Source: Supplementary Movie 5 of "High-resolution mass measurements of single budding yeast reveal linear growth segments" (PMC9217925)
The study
The authors adapt a 'picobalance' to follow the total mass (water included) of one living Saccharomyces cerevisiae cell while imaging it. The cell is stuck with concanavalin A to the free end of a tiny cantilever, which a low-power blue laser makes oscillate. Mass attached to the cantilever shifts its resonance frequency, which is converted to picograms, accounting for cell position.

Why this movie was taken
It is an example recording in 'sweep mode', in which the lasers are switched off between mass readings to limit light stress. Cells are haploid, in pre-conditioned minimal glucose medium at 30 °C; the exact strain is not stated for this movie. Left: differential interference contrast (DIC) view of the cantilever end, with no fluorescence shown. Right: mass (pg) against time (min); grey dots are single readings, the red line their moving average (350 s window in the paper's sweep-mode data). The printed clock runs from 5 to 170 min, about 5 min per frame. Printed scale bar 5 µm (a supplementary legend says 10 µm).

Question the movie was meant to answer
How do the appearance of the cell and the mass on the cantilever change over time, and how do the two relate?

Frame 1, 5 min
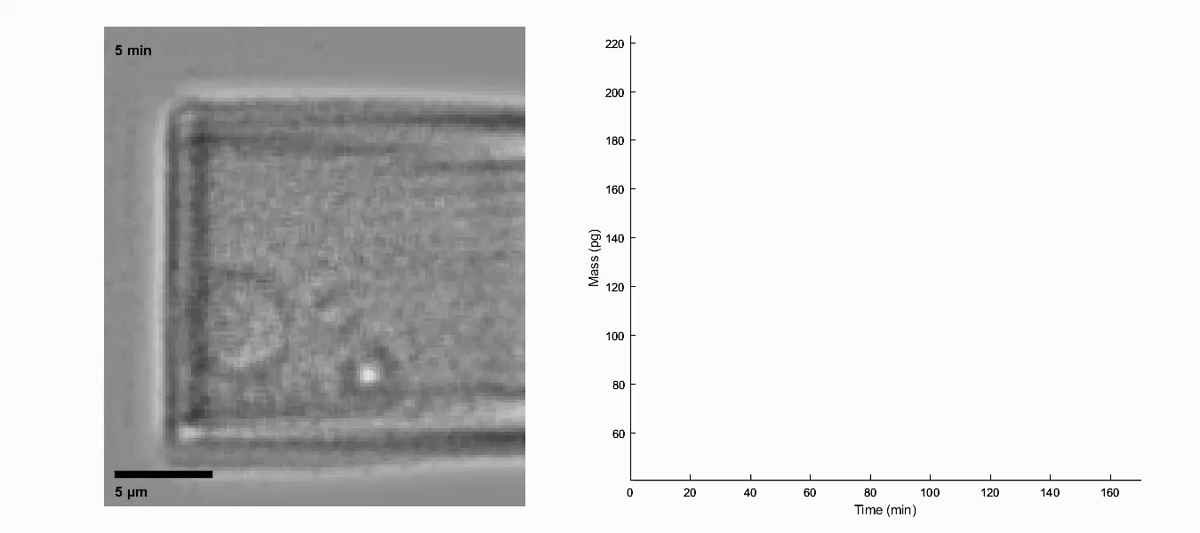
A single haploid budding yeast cell sits near the free end of the cantilever, held by concanavalin A, a lectin that binds mannose-rich glycoproteins in its wall. The cell is a turgid, walled compartment, mostly water, and its total mass rises when it takes up water and nutrients and builds protein, wall and membrane. In yeast generally, a G1 cell grows until it passes Start. Polarised actin and secretion then direct most surface growth into a bud, which receives a nucleus at mitosis and separates after cytokinesis and septum digestion. A daughter that stays attached would still be weighed with its mother. The experiment asks whether mass accumulates steadily or changes pace as these stages pass, with the light kept low so that photodamage does not itself slow growth.

At 5 min the cell appears as a faint, rounded body roughly 4–5 µm across by the printed bar, a plausible size for a haploid. I cannot make out a bud joined to it, so it may be unbudded, but the weak DIC contrast could hide a small one. The little structure beside it and the bright spot farther along the cantilever cannot be identified yet. No mass has been plotted, so its growth state is still unknown.

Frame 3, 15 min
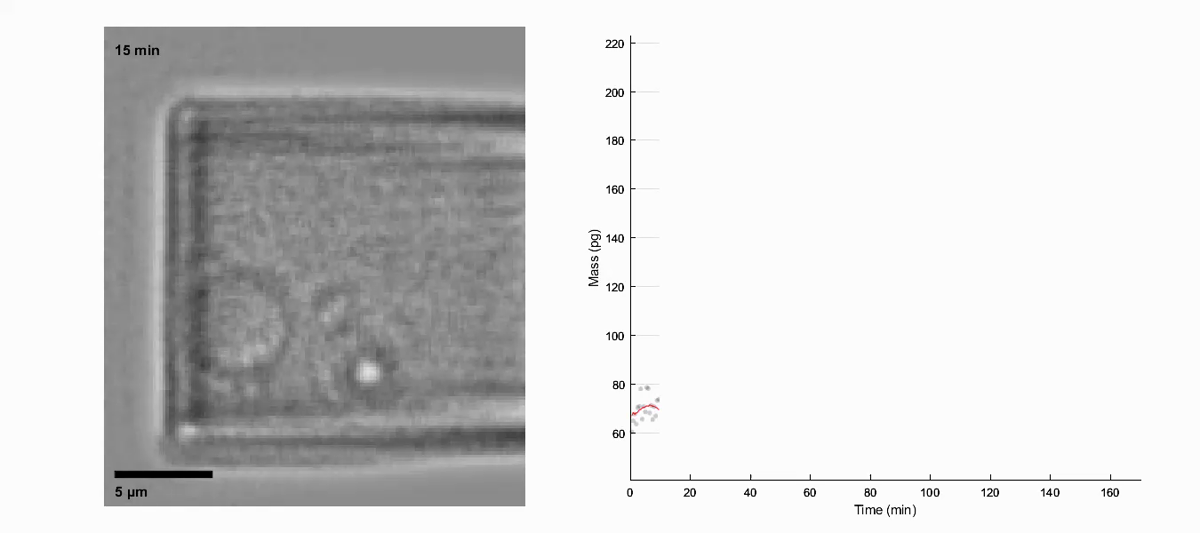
The cell now has a starting mass of about 70 pg and shows no resolved growth or shape change. A sphere of that mass, at a typical yeast density of about 1.1 g/ml, would be about 5 µm across. This is close to the cell's apparent outline and supports the printed 5 µm bar; a cell twice as wide would weigh roughly eight times more.

The averaged mass goes from about 67 to 71 pg and then eases back to about 70, while single readings scatter from about 63 to 78. In minimal glucose medium, a cell doubling in roughly two hours would gain only about 4 pg in ten minutes. Growth is therefore probably under way, but this short trace cannot separate it from measurement noise, and the dip is not evidence of mass loss. The outline stays rounded with no clear bud, which fits G1 but does not prove it. The neighbouring structures remain unidentified and stay in place.

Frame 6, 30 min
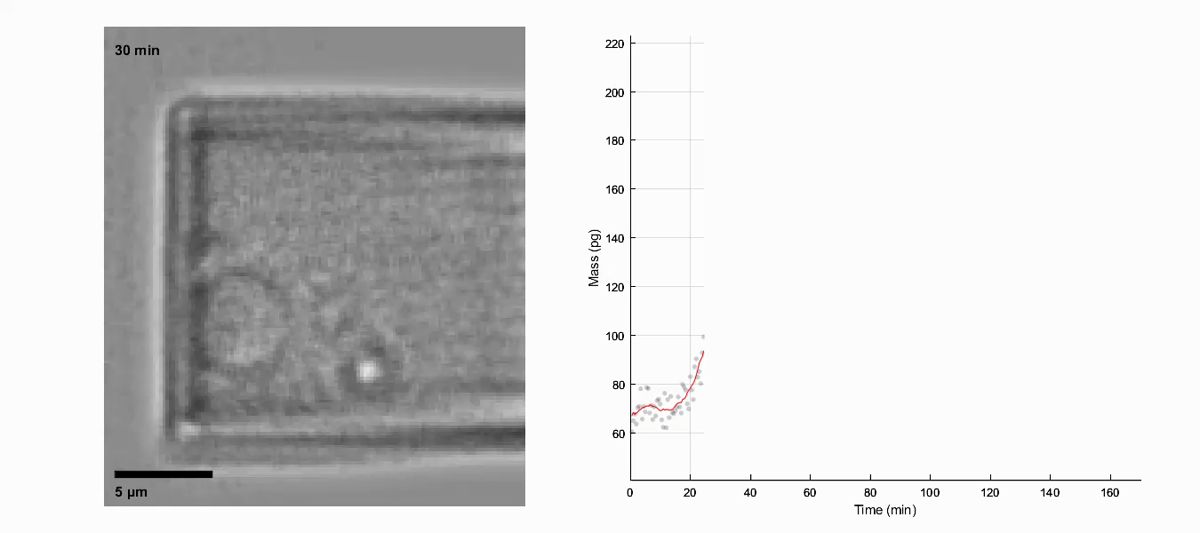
The cell has probably passed Start and begun to bud, and its measured mass is now climbing steeply. A small notch-like outline appears by 20 min where the cell meets the cantilever's free edge and persists at 25 and 30 min, by then roughly 2 µm along the edge. Steady persistence at one site favours a bud, though no neck is resolved. In yeast, Start leads to Cdc42 polarisation, which directs secretion to such a site. The average holds near 70 pg until about 15 min on the graph, then reaches roughly 93 pg by about 24 min, so the change of pace and the first sign of the bud coincide within a frame. Another cell in this study likewise stays flat until its budded phase is marked, then gains mass.

A gain of a third in ten minutes, if sustained, would double the cell in about 25 min, faster than biosynthesis normally allows in yeast, and a bud this small holds only a few picograms. The rounded body is near 4.9 µm across, perhaps slightly wider than at 15 min. The mother may therefore be growing too. Water entry could contribute, as could a change in how the cell loads the cantilever.

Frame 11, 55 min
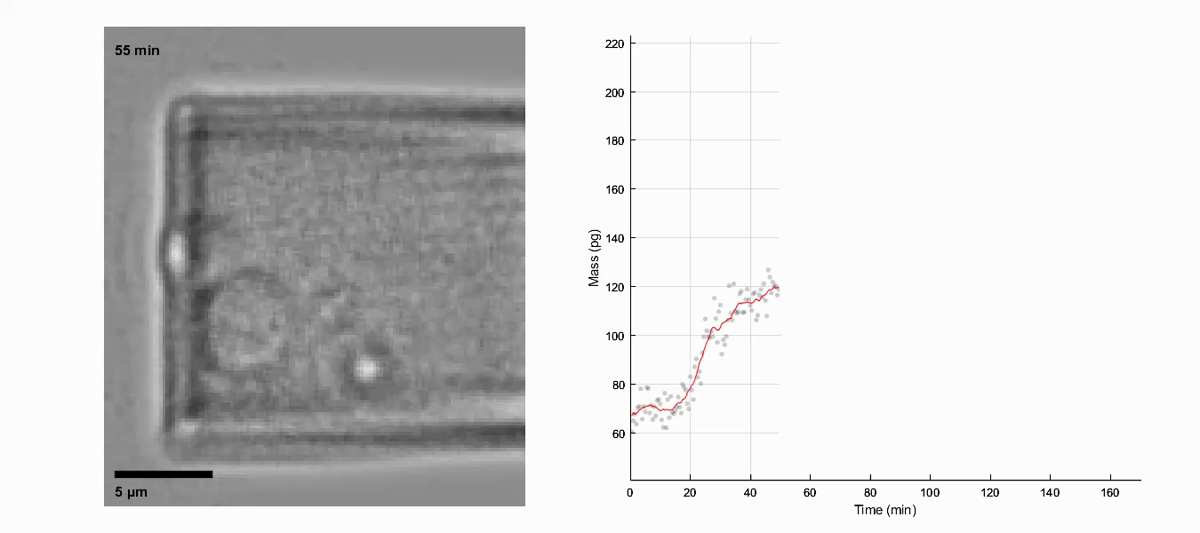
The cell is now building a bud while its measured mass still rises, but more slowly. The small body first hinted at by 20 min shows a bright rim at the cantilever's free edge from about 40 min, then enlarges and brightens to span about 3 µm along the edge by 55 min. Steady enlargement in one place beside the cell favours a bud over debris, although its neck to the mother is not resolved. In yeast, such growth reflects Cdc42-polarised actin cables delivering secretory vesicles to one site.

The steep rise lasted until about 28 min on the graph, reaching roughly 103 pg; the average then climbed unevenly to about 120 pg by 50 min, around 0.8 pg/min instead of 2.5. The mother also widens, from about 4.9 µm around 20-30 min to about 5.3 µm, small in outline but equal to nearly 20 pg. A mother of that size and a 3.3 µm bud would together weigh about 107 pg, so growth of the two explains most of the present mass within the error of the outlines. The speed of the early jump is harder to explain: at its end, visible size accounts for only about 85 of 103 pg. Water entry, hidden growth or a loading contribution remains possible.

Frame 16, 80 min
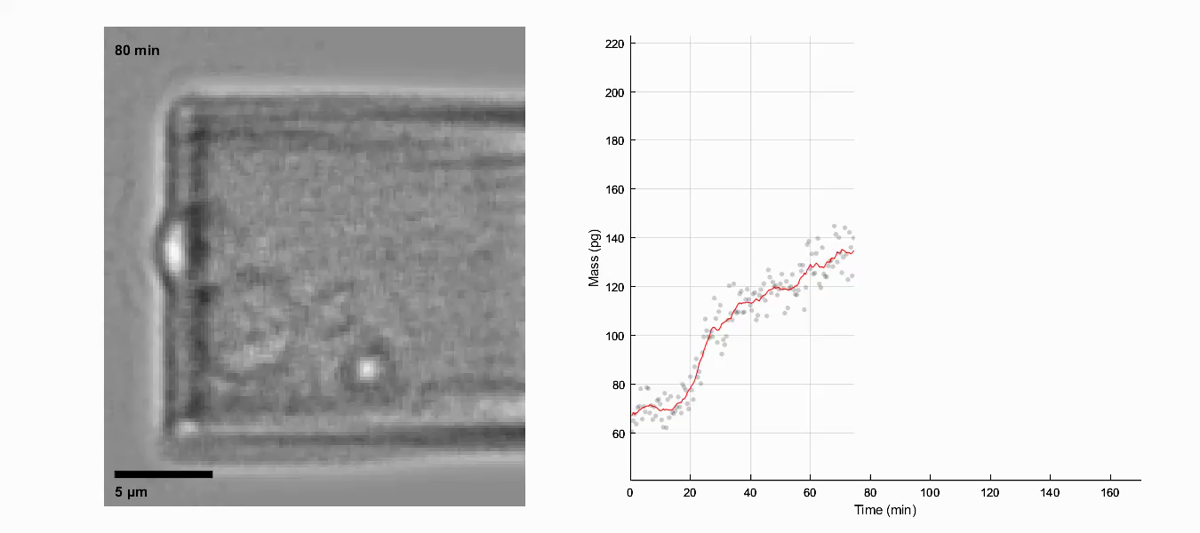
The bud is taking an increasing share of growth while the mother, after widening earlier, holds near 5.4 µm. The bud's rim bulges about 0.7 µm past the cantilever's free edge, up from about 0.4 µm, and spans about 3.8 µm along it, up from about 3.3 µm. A faint arc also shows part of it lying over the cantilever. This fits S/G2 growth as known from other yeast work: the mother makes much of the material, and polarised secretion adds surface mainly to the bud. The cell-cycle stage cannot be read without a nuclear marker.

The averaged mass pauses near 119-120 pg around 50–55 min, then climbs to about 135 pg by 75 min, averaging 0.6 pg/min. Growth of a sphere from 3.3 to 3.8 µm would add about 11 pg, so the bud could account for most of this gain. Mother and bud together would weigh about 120–125 pg, close to the reading. The speed of the earlier jump remains unexplained, and the brief pause is too small against the scatter to assign to a cell-cycle event.

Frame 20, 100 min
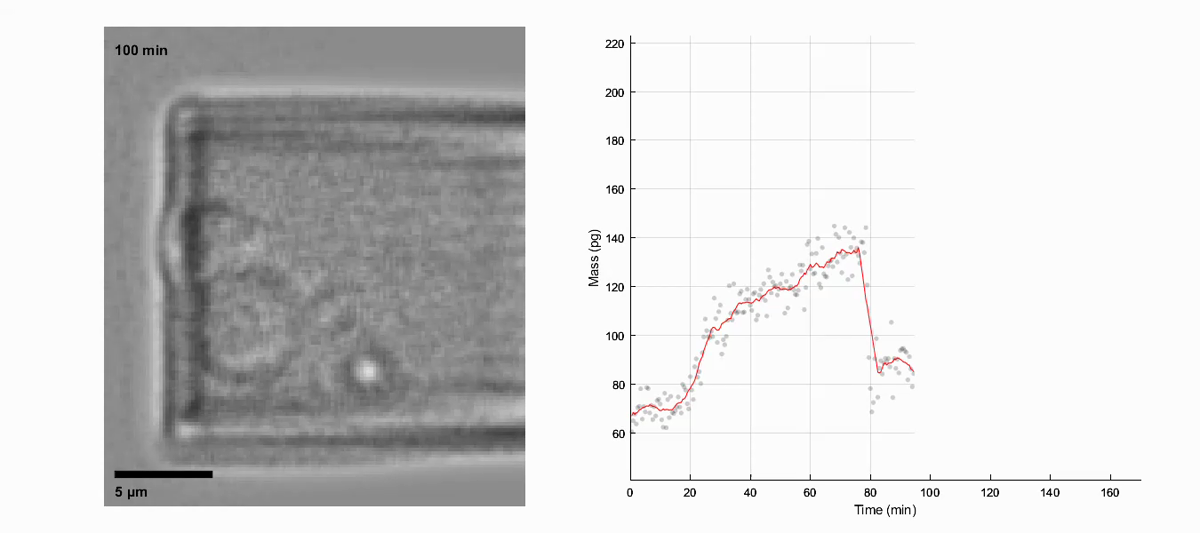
The daughter has probably come partly loose from the mother, so that the balance stops weighing most of it although it is still there. Single readings fall from about 140 to 70–90 pg within a few minutes near 79 min on the graph; the average drops from 135 to about 85 pg and shows no renewed growth by 95 min. Living yeast cannot burn off 50 pg that fast, and the mother stays round at about 5.4 µm, so neither starvation nor her lysis fits.

The smaller body moves in the same frame as the fall: its rim jumps from about 0.7 to 1.6 µm past the edge at 85 min, stays tilted out through 95 min, and by 100 min has swung back over the cantilever as a curved outline beside the mother. Septum digestion, which in yeast follows cytokinesis (PMC4951512), could free a daughter to pivot this way, but division is not resolved. A sphere of 5.4 µm weighs about 90 pg, so the remaining reading is close to the mother alone, and the lost 50 pg is close to the size of the smaller body, which spans about 4 µm. The body stays in view while the reading is low, so its loose attachment, rather than its loss, is the simplest explanation. That coupling is inferred, not seen.

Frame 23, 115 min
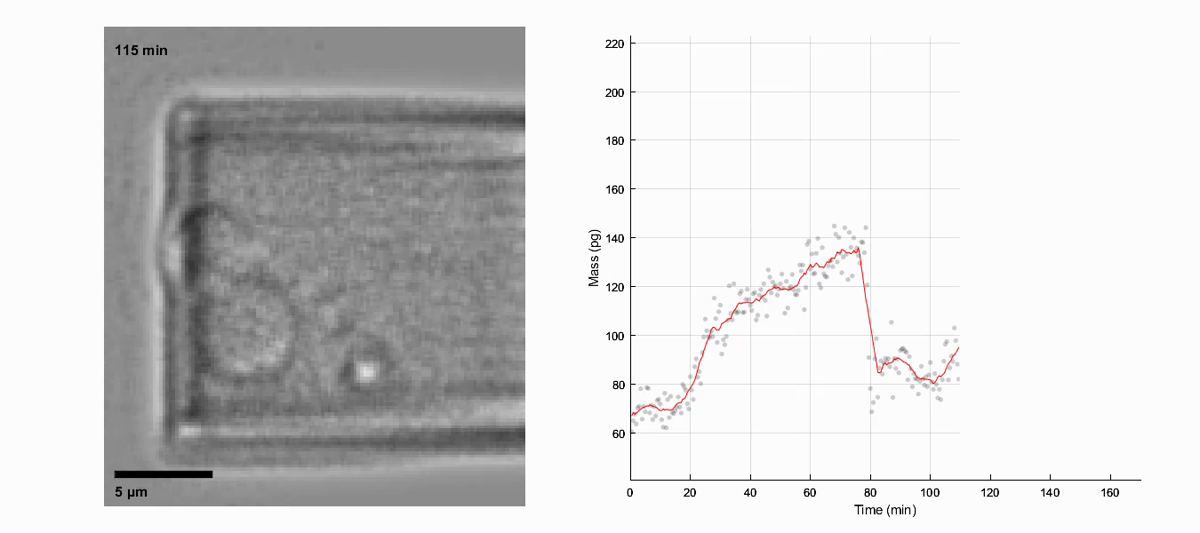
The mother and the smaller body both remain in place, and the measured mass is beginning to rise again after its collapse. The average drifts from about 86 pg at 94 min down to about 80 by 101 min on the graph, then climbs to about 95 by 110 min, with most of the single readings following. That is nearly 2 pg/min, fast for biosynthesis alone, so a returning contribution from the daughter probably adds to growth.

The mother keeps her rounded outline of roughly 5.3 µm, which alone would weigh about 85 pg. The low reading is therefore close to the mother by herself, even though the smaller body is plainly beside her, its curved wall lying over the cantilever and its rim still reaching the free edge. Mother plus a daughter of about 4 µm would also come near the 135 pg peak, so no unseen cell is needed. The daughter may be regaining firm contact as it settles against the lectin-coated surface, which is a guess. No new bud or completed separation is resolved, so a second cycle cannot be claimed.

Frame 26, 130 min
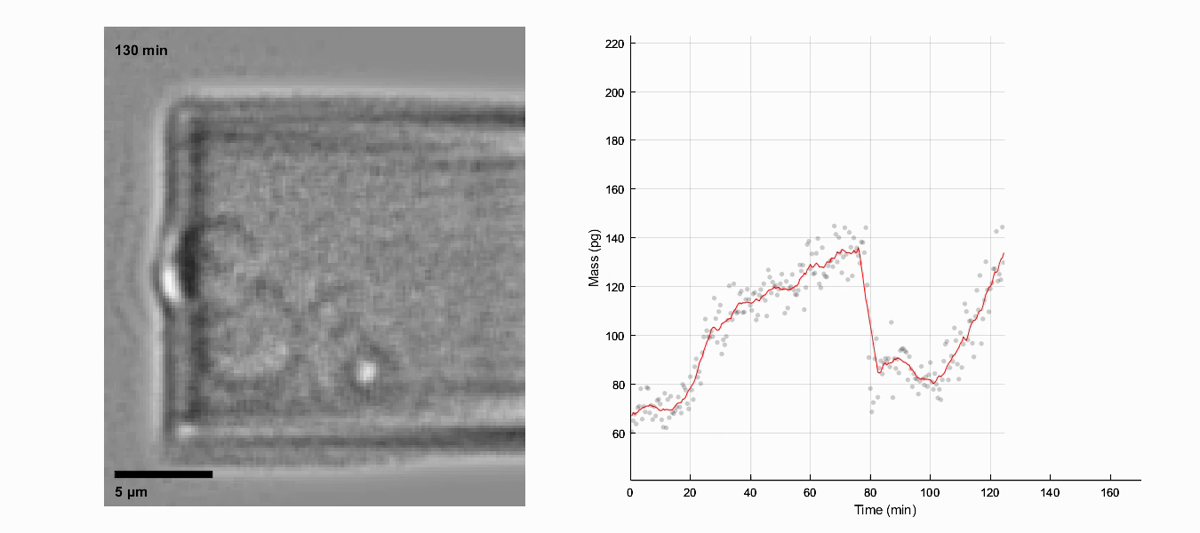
A new bud has probably appeared beside the two cells, while the measured mass recovers faster than ordinary biosynthesis allows. The average climbs almost steadily from about 96 pg to 133 pg between 110 and 124 min on the graph, about 2.6 pg/min, returning to its level before the collapse.

Since the low at 101 min the gain is over 50 pg, about what was lost at 79 min and about the content of the daughter, and no new cell arrives from outside. The simplest reading is that the daughter, still lying partly over the cantilever, has become firmly coupled again, with growth adding to it; the recoupling is inferred. The first body's dim rim remains at the free edge, but at 125 min a separate, brighter rim begins at its side nearest the mother and is larger by 130 min, bulging about 0.8 µm past the edge. Two rims side by side favour a new bud over the daughter simply tilting. It lies close to the junction between mother and daughter, so its parent cannot be named, and no neck is resolved.

The mother stays near 5.3 µm but has shifted about 0.4 µm away from the daughter since 95 min, as if the neighbours were pressing her aside.

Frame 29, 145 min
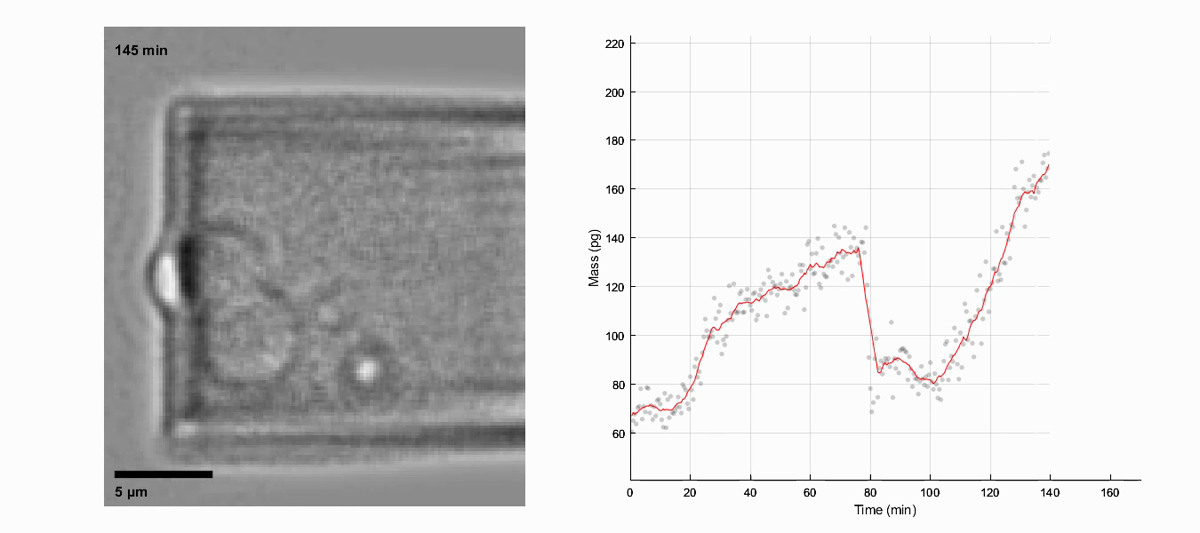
The new bud beyond the free edge is enlarging, and the cells continue to regain mass. Its rim bulges about 0.3 µm farther past the edge than at 130 min, to about 1.1 µm, with a steady and broadening outline that fits polarised growth. The second cell's curved far wall is clearer but has not measurably advanced along the cantilever. The mother stays near 5.3 µm, with a dark boundary between the two, but cytokinesis cannot be read from it.

The average mass rises from about 133 to 158 pg by 131 min on the graph, pauses for a few minutes, then reaches about 170. Mass has doubled since 101 min in about half an hour, too fast for biosynthesis alone. If about 50 pg of it is the daughter being weighed again, the other 30 pg gained by 131 min would be about 1 pg/min, which growth can supply. A mother of 5.3 µm, a daughter near 4.8 µm and a small bud would together weigh close to the present reading, although the daughter's size is uncertain because much of her outline is hidden. The brief pause resembles scatter.

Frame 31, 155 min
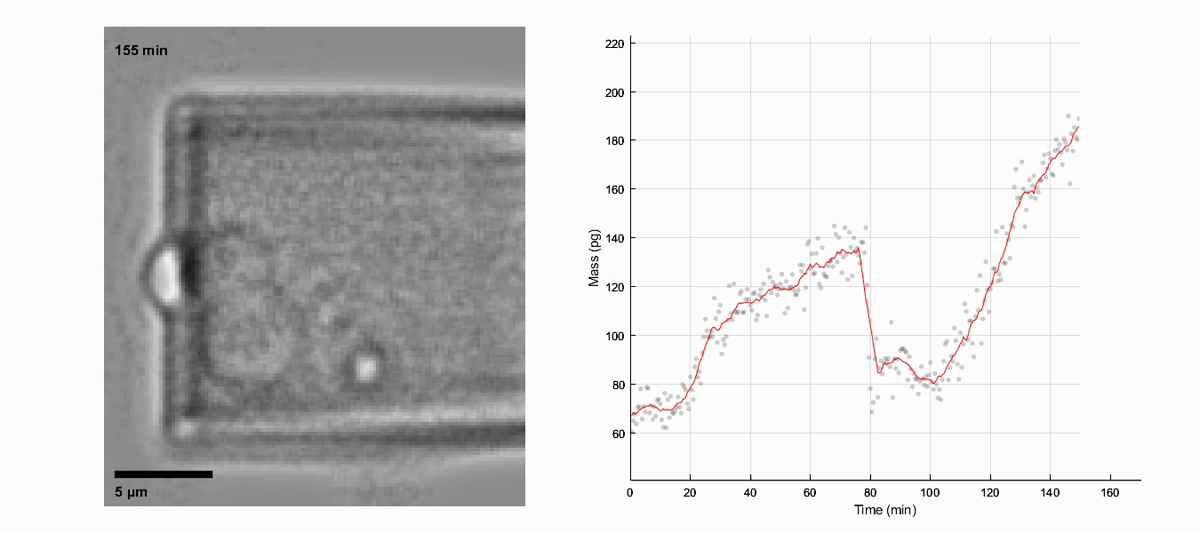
The cells are still gaining mass, now at a pace that growth alone could nearly explain. The average climbs from about 170 to 186 pg between 140 and 149 min on the graph, a little over 1.5 pg/min. That is slower than the 2.6 pg/min seen earlier and would double the total in roughly 80 min, brisk for minimal medium but within yeast's range, especially if several bodies contribute. The reading also lies close to the line extended from the 30–75 min rise, about 188 pg at 150 min. Mass that had been lost for good would have left the trace below that line, so this supports a daughter that was briefly under-weighed rather than a cell that left.

The bud beyond the free edge bulges about 0.2 µm farther, to about 1.3 µm, and spans about 4 µm along the edge, while the second cell's far wall becomes fainter, probably through focus. The bud may be taking much of the new surface; no neck is resolved.

The mother stays near 5.3 µm, though outlines blur, so neither cytokinesis nor separation can be judged.

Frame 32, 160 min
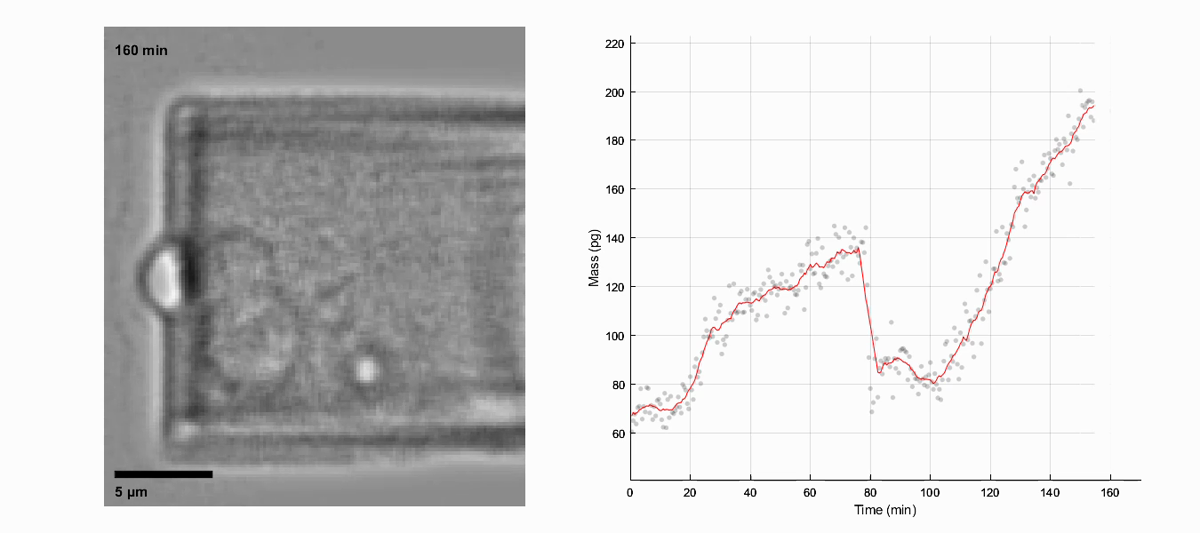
The cells are still gaining mass at about the pace of the last note, and the total fits a mother, a daughter and a well-grown new bud. The average rises from about 186 to 195 pg between 149 and 155 min on the graph, nearly 2 pg/min, though five minutes is too short to call a change of rate. A 5.3 µm mother weighs about 86 pg and a 4.1 µm bud about 40, leaving roughly 68 pg for the daughter, equivalent to a sphere of 4.9 µm. That is plausible for a daughter that has kept growing since 85 min. The bud spans about 4.1 µm along the edge and bulges about 0.25 µm farther past it, but no neck or septum shows.

The second cell's curved far wall is clear again, so its fading at 155 min was probably a focus effect rather than movement.

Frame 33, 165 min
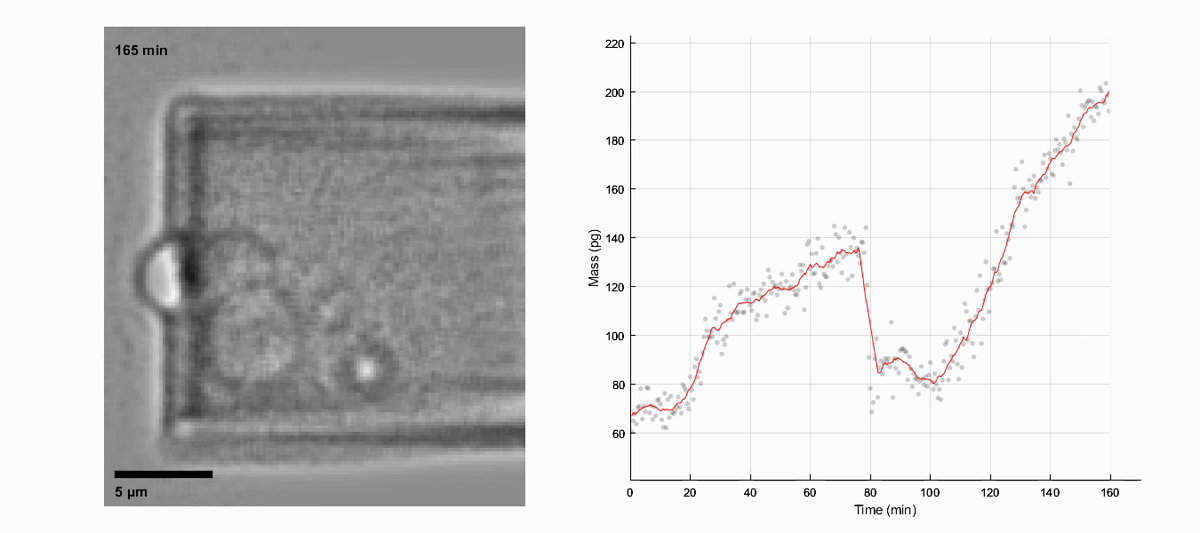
The cells are still growing, and the bud beyond the free edge takes at least part of the new material. Its rim reaches about 0.1 µm farther out and spans about 4.3 µm along the edge, up by only about 0.1 µm, while the mother and second cell keep similar outlines. The averaged mass goes from about 195 to 200 pg between 155 and 160 min on the graph. A sphere widening from 4.15 to 4.25 µm would add about 3 pg, so the bud could supply more than half the gain, but a step this small is close to the limit of the outlines. No neck or septum shows, and the focus has shifted slightly.

The gain over the last ten minutes averages 1.5 pg/min, as before, so the faster step at 155 min was probably scatter. Across the recording the mass has nearly tripled, equivalent to doubling about every 100 min, which is plausible for yeast. That favours the fall and fast rebound being largely a loading disturbance, without ruling out real loss.

